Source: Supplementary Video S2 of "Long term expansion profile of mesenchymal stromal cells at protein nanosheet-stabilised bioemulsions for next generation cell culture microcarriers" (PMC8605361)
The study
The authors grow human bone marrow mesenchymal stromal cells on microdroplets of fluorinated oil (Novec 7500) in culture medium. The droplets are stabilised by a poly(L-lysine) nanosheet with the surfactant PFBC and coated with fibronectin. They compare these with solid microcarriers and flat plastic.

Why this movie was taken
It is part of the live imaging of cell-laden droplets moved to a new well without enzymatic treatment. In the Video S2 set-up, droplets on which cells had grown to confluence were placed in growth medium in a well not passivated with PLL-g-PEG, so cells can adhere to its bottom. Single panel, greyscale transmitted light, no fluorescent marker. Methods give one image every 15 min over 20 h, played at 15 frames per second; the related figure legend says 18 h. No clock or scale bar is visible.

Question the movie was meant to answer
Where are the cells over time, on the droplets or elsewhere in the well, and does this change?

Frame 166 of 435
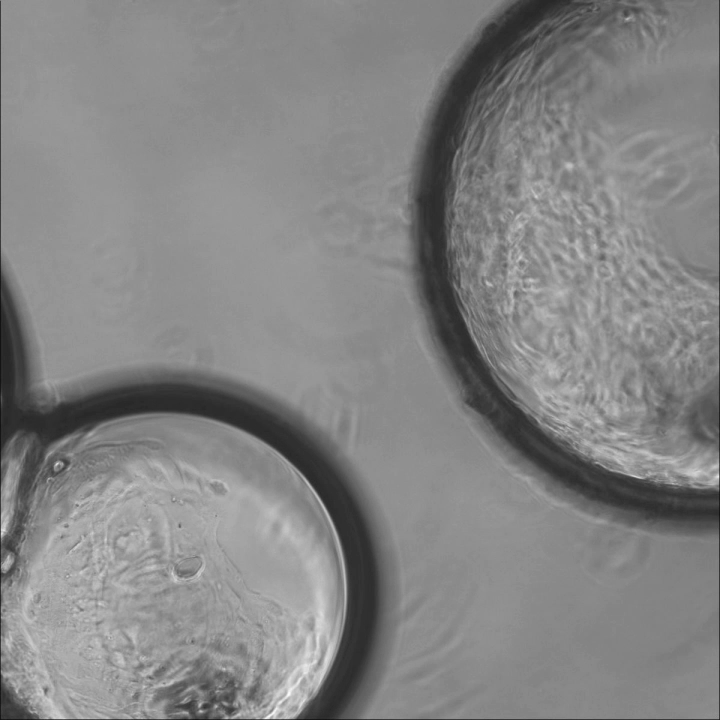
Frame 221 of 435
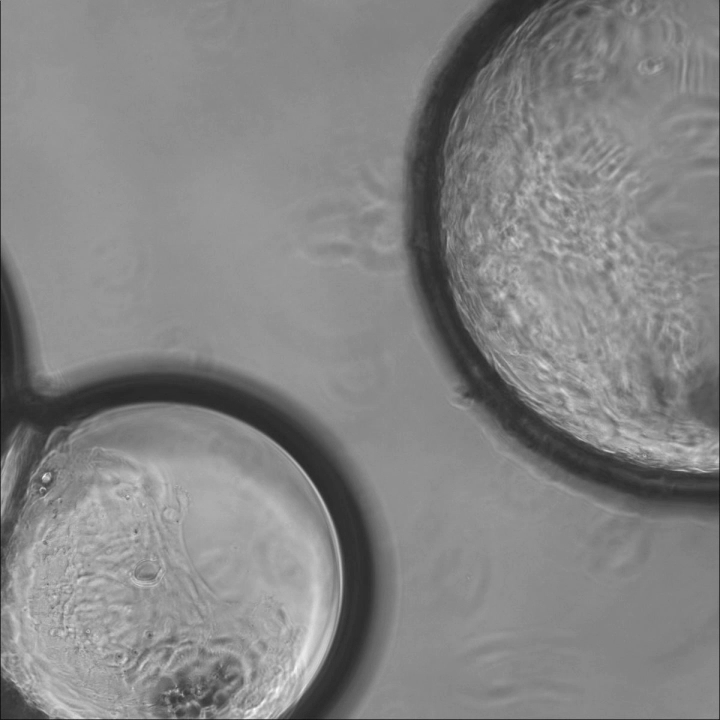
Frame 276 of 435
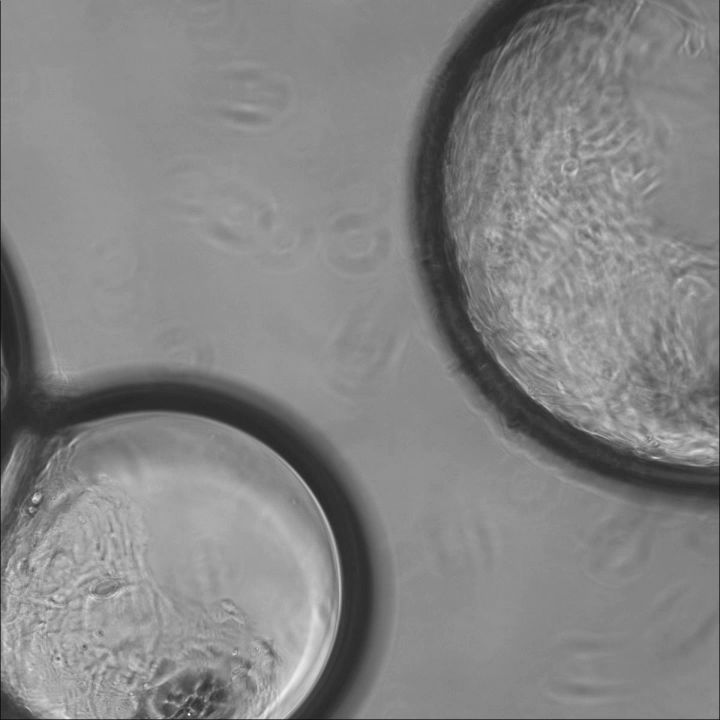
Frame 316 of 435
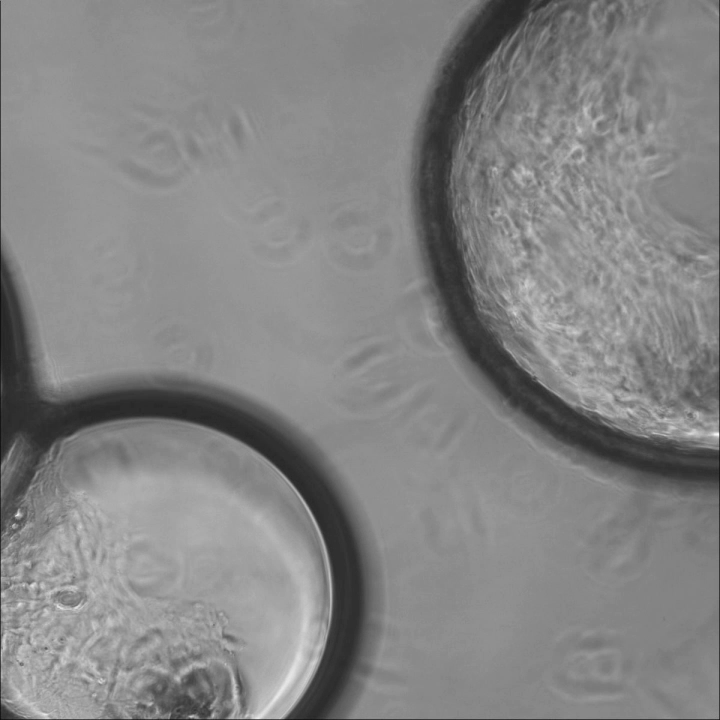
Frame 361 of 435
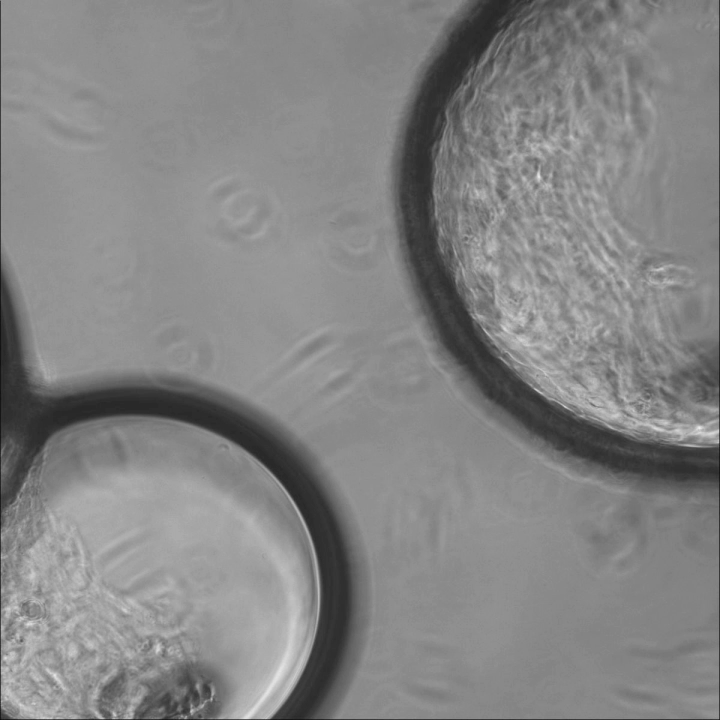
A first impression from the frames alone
Dewetting-like withdrawal of a cell sheet from a liquid-supported interface. Seen: a taut concave margin forms (about 160-221), its strands shorten, and bare interface spreads until the sheet is confined near the neighbour and the lower edge. This happens with no enzyme in the set-up. Inference: actomyosin tension may overcome anchors, tear the nanosheet or drag it along. Active dewetting of cell layers is known on other substrates; on an oil droplet the substrate itself might move with the cells, which would limit carrier stability.

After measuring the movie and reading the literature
Cell sheet gathers and retreats on oil droplet
On 1 of 4 oil droplets examined, a layer of stem cells drew together and slid towards the neighbouring droplet over about 13 hours, leaving bare surface; the paper already outlines this retreat as migration, and related papers report cell layers pulling together or tearing on such liquid surfaces.

No test here can show what drives the movement: there is no myosin block and no label on nanosheet or actin. One control also speaks against a simple story, as described below.

The withdrawal itself is real, on 1 of 4 droplets measured. The stem-cell layer on the lower droplet first covers nearly all of the visible face. From about frame 136 a bare area opens, bounded by a smooth concave edge with aligned strands. Textured area in a droplet-fixed window falls from 0.97 at frame 121 to 0.56-0.62 at frames 331-391, at every threshold tried. Each image is repeated five times, so this is 52 images, about 13 hours.

Points in the sheet also draw together. Their separation shrinks in 19 of 19 one-hour windows, clearly in 13, by about 2% per hour, and this starts before a gap is visible. The same measurement finds an artificial contraction and reads 1.00 for a simulated rolling droplet in 36 of 36 runs, so rotation alone is excluded as far as the model holds. An earlier, sparser track set was mixed, dense flow did not show uniform contraction, and the margin is noisy late. Part of the droplet is outside the field, so total covered area is unknown.

The control: in the companion movie the right droplet gathers too, 0.768 against 0.671 here in flat projection, yet it fills up. The other two droplets read 0.907 and 1.094. Gathering alone therefore does not open a gap; loss of hold at the free edge, or pull from contacts, may be needed. That is inference.

I favour a cohesive sheet gathering and sliding towards its contacts, at 0.6, with directed collective migration at 0.3. The two may act together, since floor cells do increase. Tearing or dragging of the nanosheet is untested, and dewetting is an analogy.

The source paper outlines this very margin in Figure 3D at 0, 6, 12 and 18 hours, and reads it as transfer to the solid. Figures 1 and 2 and the supplement do not add to it. The nearest other paper shows the same cell type folding and fracturing such nanosheets, with gaps in dense cultures and disruption prevented by blebbistatin. Sheet detachment and aggregation on perfluorocarbon are also in print. What is left is modest: a measured, live gathering of one sheet, suggesting that migration is not the whole account.

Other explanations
1. Directed collective migration to the well or neighbour, the paper's reading: 0.3. For: floor texture rises (median 0.81 to 1.04-1.08, fraction above 1.5 from 0.12 to 0.31); Fig. 3D outlines cells on the solid; crowding at a contact by migration could also give ratios below 1, and the mmc2 right droplet gathers without withdrawal. Against: a smooth, continuous, strand-lined trailing edge. Migration and pulling may act together; the movie does not separate them.
2. Droplet rotation as sole cause: 0.05. For: near-uniform leftward flow. Against: rolling simulations give ratio 1.00, data give 0.955-0.999 per window; landmark distance halves. Some rotation on top is possible.
3. Focus or drift artefact: 0.03. Ring width is 29.5-31 px through frames 1-391 and measurements were made relative to the droplet. A real height or shape change follows after 396.
4. Other, such as cell loss or death: 0.02; not assessed.

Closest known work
Nearest: PMC11468436 (opened). Same: MSCs, PLL/PFBC/fibronectin on Novec 7500; cells fold and fracture tagged nanosheets, gaps of several hundred micrometres in dense cultures on low molecular weight PLL, prevented (disruption) by blebbistatin. Differs: set time points, no live margin, not after transfer to an uncoated well.
PMC8605361 (opened, source): same margin outlined, explained as migration.
PMC5485050 (opened): hMSC sheets detach and fold at day 6 on flat FC40/medium without enzyme, ascribed to a stretched protein layer. Differs: flat, no nanosheet surfactant.
PMC7984227 (opened): hMSCs aggregate at the centre of perfluorocarbon droplet clusters after confluence, ascribed to contraction of the interface. Differs: days, no margin tracking.
PMC9869332 (opened): nothing relevant found.
PMC8786814 (abstract only): models traction against contractility in cell layers.
Left as new: only the live, measured gathering of one sheet.

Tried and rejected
Margin along three rays failed on rim texture; by rows it was noisy. First feature tracking was too sparse, several windows failed, and was replaced by forward-backward tracking with controls. Dense flow gave no uniform contraction. The claim that gathering is special to the withdrawing droplet was rejected: mmc2 right gathers too. Surviving points differ between windows, so the product 0.685 is an accumulated rate, not one set of points followed throughout. Cells on the far face could not be separated from floor cells seen through the oil.

